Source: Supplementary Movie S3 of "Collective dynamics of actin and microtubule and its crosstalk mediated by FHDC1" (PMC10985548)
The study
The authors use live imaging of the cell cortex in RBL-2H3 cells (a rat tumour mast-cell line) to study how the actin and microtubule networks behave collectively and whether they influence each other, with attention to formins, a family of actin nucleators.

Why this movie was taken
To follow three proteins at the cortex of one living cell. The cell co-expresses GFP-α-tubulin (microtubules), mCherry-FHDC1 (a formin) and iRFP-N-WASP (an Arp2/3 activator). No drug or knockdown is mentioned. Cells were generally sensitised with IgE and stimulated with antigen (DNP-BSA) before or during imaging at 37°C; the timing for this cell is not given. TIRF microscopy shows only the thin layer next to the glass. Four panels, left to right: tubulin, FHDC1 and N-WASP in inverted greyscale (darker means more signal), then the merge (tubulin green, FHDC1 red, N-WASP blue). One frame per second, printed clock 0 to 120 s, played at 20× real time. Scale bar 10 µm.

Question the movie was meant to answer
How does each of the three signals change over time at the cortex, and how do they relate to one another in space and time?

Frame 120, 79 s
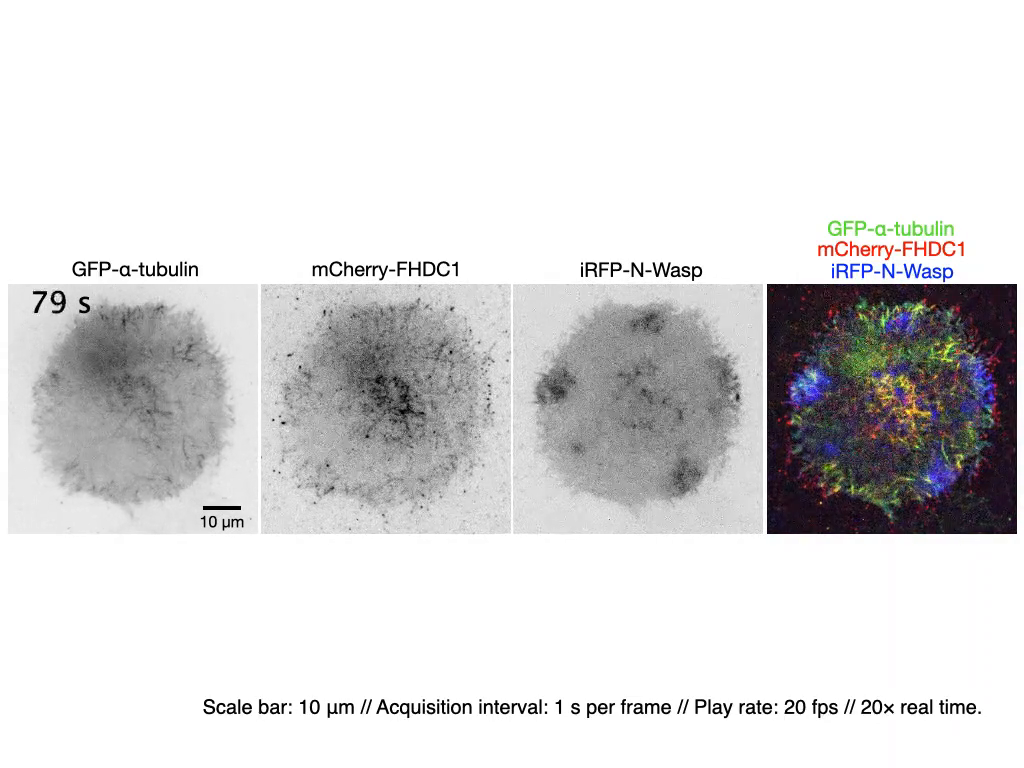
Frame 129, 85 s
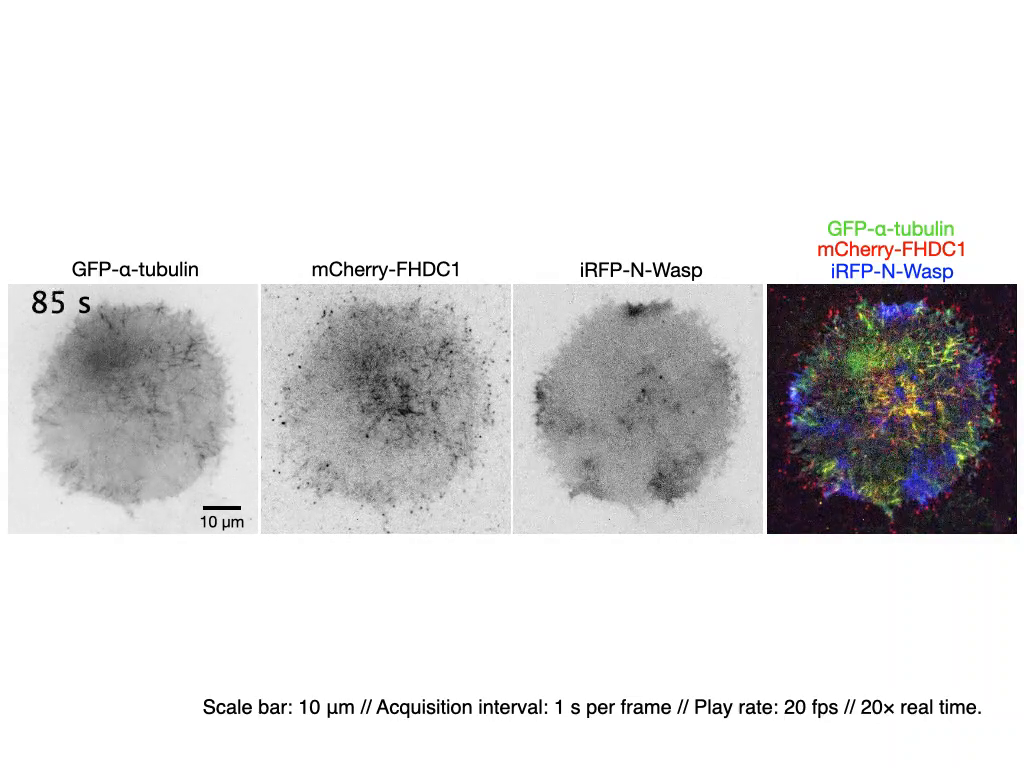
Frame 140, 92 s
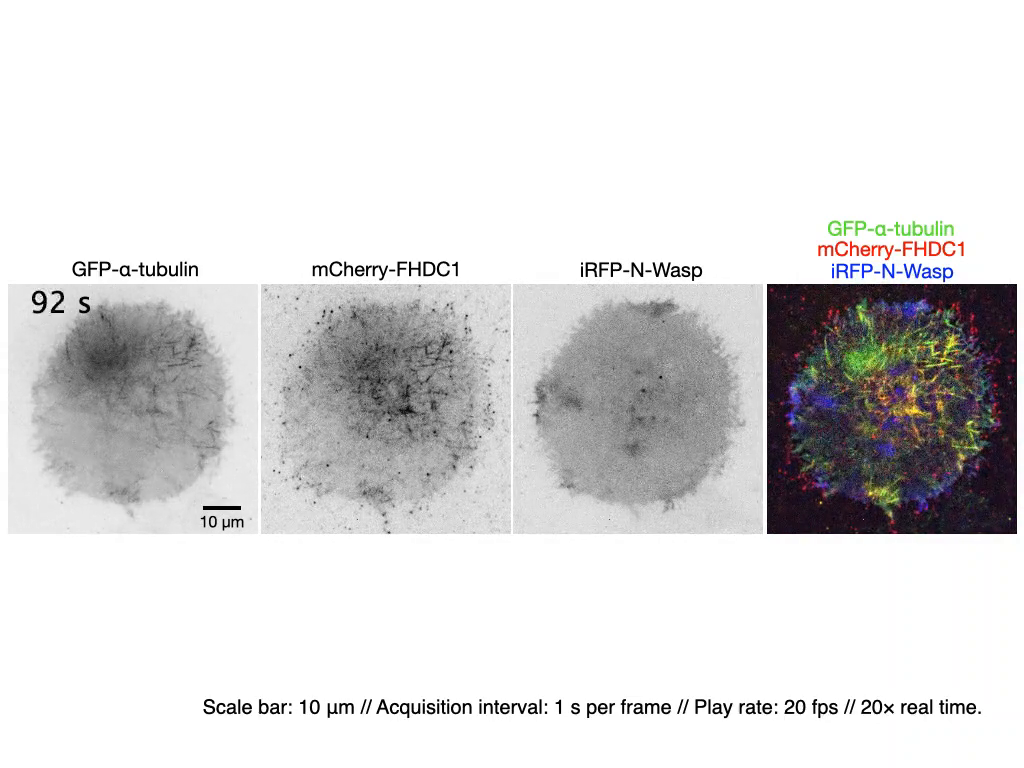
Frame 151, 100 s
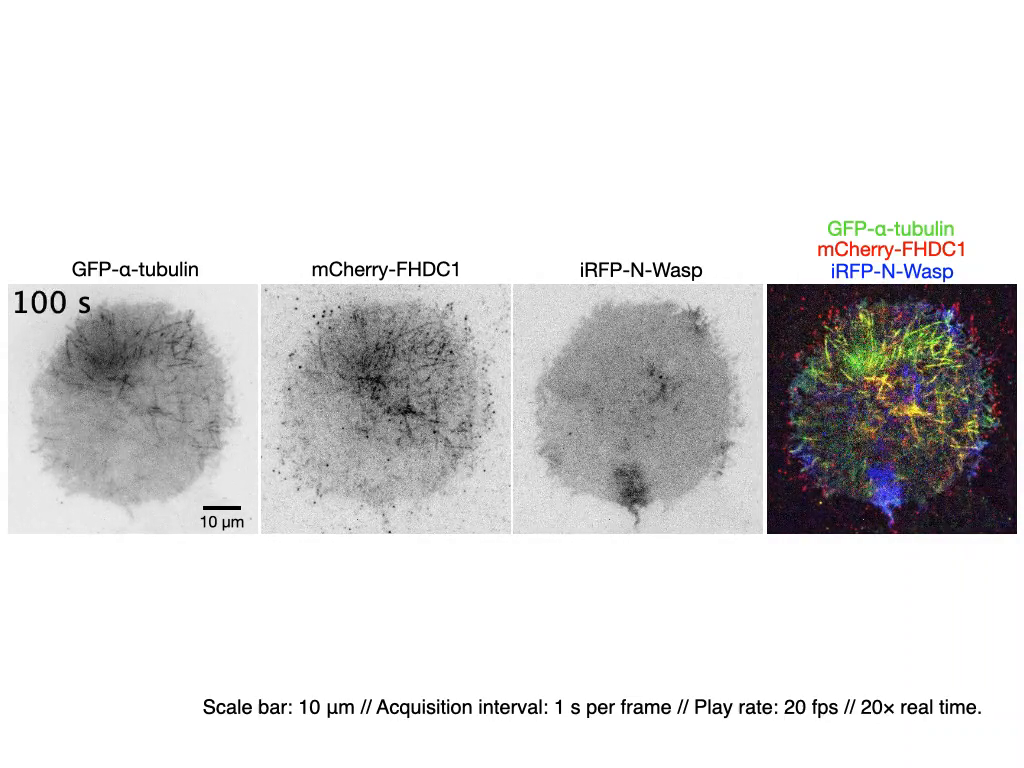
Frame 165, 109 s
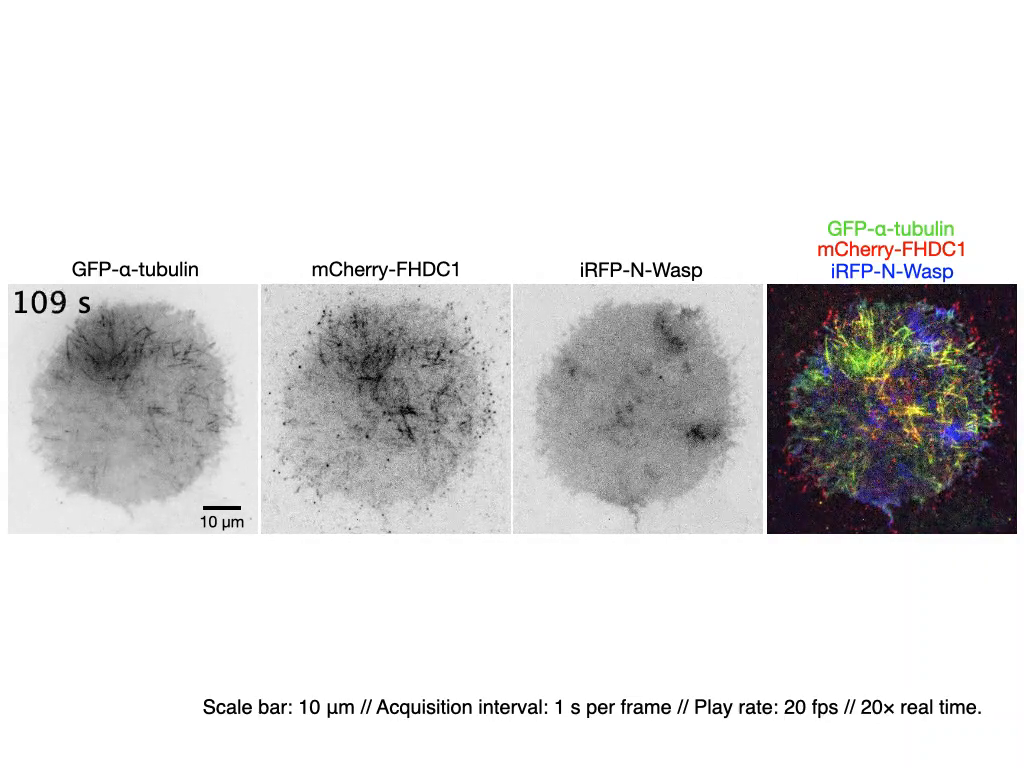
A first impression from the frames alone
FHDC1-coated microtubule tufts may mark where N-WASP fires next, not only when. Seen: a compact tuft positive for tubulin and FHDC1 strengthens through the lull. N-WASP then builds over nearly the same footprint by 96-99 s and the tuft is lost. A patch near 50-52 s likewise forms over prominent fibres. Known from other work: FHDC1 can bind microtubules and nucleate actin, and microtubule disassembly can release GTPase activators. Inference: a microtubule-formin tuft could prime a site, and its disassembly could help trigger N-WASP recruitment. The spatial prediction goes beyond a phase lag. Both could instead simply follow the same recovery clock.

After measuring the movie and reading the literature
Microtubule recovery weakly forecasts N-WASP patches, one cell
In one mast cell, spots where formin-coated microtubules have regrown unusually far for that spot are somewhat more likely to recruit N-WASP a few seconds later, but most of this forecast is already contained in where N-WASP waves have recently been, and in a second cell filmed without the formin the microtubules added nothing.

What could not be tested comes first: no movie pairs N-WASP with FHDC1 loss or with local microtubule depolymerisation, and only one cell shows FHDC1 with N-WASP. The one other testable cell spoke against added prediction.

The tufts are real, 2 of 2. On the lower margin, microtubules and FHDC1 build up together to 92-95 s. N-WASP, near baseline there for about 53 s, rises from 94 s and peaks at 99 s. At the upper right the same happens at 50-52 s. In both, N-WASP is about half risen before the microtubules clearly fade, and the whole-cell average agrees. Disassembly as the trigger of N-WASP is therefore poorly supported. The N-WASP patch covers the tuft but is more than twice as large, and N-WASP peaks later outwards along the radius, so a moving disturbance may have reached the tuft.

Do tufts mark where N-WASP fires next? I matched 686 onset blocks (85 clusters, one cell) with cortex at the same time, radius and rest. Before onset, tubulin and FHDC1 were high for that spot: above 68% and 65% of controls, with shifted nulls averaging 53% and 52%. Absolute level was near chance, 52% and 48%, though a stricter threshold gave 60% for tubulin. Elapsed time alone did worse here: at 12-16 s of rest, recovered blocks fired in 27.5% of cases and unrecovered ones in 1.7%.

But N-WASP history, at the spot and around it, gives AUC 0.759 at 6 s ahead. Both channels raise it to 0.780; shifted controls give 0.742-0.755. FHDC1 alone gives 0.774, against 0.769 for one shifted control, and at new ignitions FHDC1 lies within its null range. In Video4 (1434 onset blocks, 113 clusters, no FHDC1), tubulin is 59%, its null maximum 58%; it does worse than elapsed time plus radius (0.618 against 0.688) and adds nothing (0.852 to 0.853).

My inference is that regrown microtubules mainly report how far a patch has recovered. A small site-priming role is not excluded. In the paper, Cdc42 waves continue after nocodazole removes filaments (Fig 8A), whereas taxol and FHDC1 knockdown reduce waves; neither tests site choice.

The source paper already shows the build-up, loss at N-WASP arrival and early FHDC1, and proposes local FHDC1 release. Causal arrive-then-withdraw signalling is known at focal adhesions. What remains new is a modest, single-cell spatial measurement. It needs several FHDC1/N-WASP cells, then local microtubule depolymerisation.

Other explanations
A. Tuft primes the site and its disassembly triggers N-WASP (about 10% as a major cause). For: relative tubulin is high at apparent new ignitions, 0.73 [0.62-0.81], 49 blocks in 19 clusters (rolled null range 0.42-0.66); the paper reports FHDC1 knockdown reduces wave-positive cells 84.8% to 32.6% and taxol stops waves. Against: N-WASP rises before the loss in 2 of 2 tufts and on average; FHDC1 at ignitions, 0.66 [0.54-0.74], lies inside its rolled null range 0.34-0.71; absolute levels at ignitions are 0.40 and 0.44; FHDC1 alone lifts AUC to 0.774 while one rolled control reached 0.769; FHDC1 at 10 s ahead is 0.54 [0.49-0.58]; Cdc42 waves continue after nocodazole removes filaments (Fig 8A).

B. Pure elapsed-time clock (about 5%). For: firing within 8 s rises from 0.023 (rest 0-8 s) to 0.212 (16-20 s); in Video4 elapsed time plus radius beats tubulin. Against: in this cell, within each rest class from 8 s up, recovered blocks fire more (0.275 against 0.017 at 12-16 s; 0.249 against 0.040 at 30-50 s). Threshold-based rest is a crude phase measure.

C. Artefact of optics or normalisation (about 3%). Against: channels move oppositely; rolled nulls near 0.5; effect survives past-only baselines, though whole-trace baselines inflated it to 0.78-0.80. The paper's EB1 imaging argues for true shrinkage.

D. Selection of striking cases: the tuft is extreme for relative recovery (percentiles 0.92-1.00) but ordinary in absolute brightness (tubulin 0.26-0.62). The average over 85 clusters shows the direction is general in this cell; 69% of block-times with both channels above 1.5 SD did not fire within 8 s (31% of 4691 did).

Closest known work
Nearest: PMC10985548 (opened, source): same waves, same phase order, same release model. Left as new: only the measurement, in one cell, that recovery relative to a spot's own past forecasts onset beyond elapsed rest, with little beyond N-WASP history.
PMC11378572 (opened, passages): RBL-2H3 waves; FMNL1 and mDia3 precede Arp2/3, N-WASP precedes Arp3 by 2.78 s, GTPase binding sets formin timing. Same wave system; no microtubule prediction in the passages returned.
PMC11217342 (opened, passages): optogenetic microtubule targeting to focal adhesions then withdrawal triggers local GEF-H1-dependent myosin and traction. Same arrive-and-leave logic with causal proof, at adhesions, not N-WASP waves.
PMC7710677, PMC13281794, PMC5762918 (abstracts only): GEF-H1/Rho pulses; mast-cell waves set by phosphoinositides or membrane shape, an alternative upstream clock.

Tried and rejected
1. Whole-trace z-scores (0.78-0.80 for tubulin at 3-5 s after rest and radius matching) include the drop after onset. Replaced by past-only and window-excluded baselines (0.68-0.69).
2. Absolute brightness: near chance at the main threshold; local contrast weak. Not zero everywhere, see the exceptions listed.
3. Matching on neighbour N-WASP left about 6 controls per event and the leaky baseline; superseded by the history model.
4. FHDC1 better than tubulin: not supported.
5. FHDC1-specific gain over N-WASP history: 0.774, rolled maximum 0.769; not secure. Within-frame spatial AUC for both channels 0.777 against N-WASP history 0.753 and rolled 0.747-0.760. The 4 s gain (0.831 to 0.845) had no rolled control.
6. Threshold check: tubulin 0.64 and 0.73, FHDC1 0.64 and 0.66 at 0.7x and 1.4x.
7. Video4 limited to the first ~185 s before the zoom, every second file frame (1.33 s).
8. Boosted trees failed to import; only logistic models. A nonlinear N-WASP history might absorb the residual gain.
9. Intervals resample onset clusters, but all within one cell per movie.

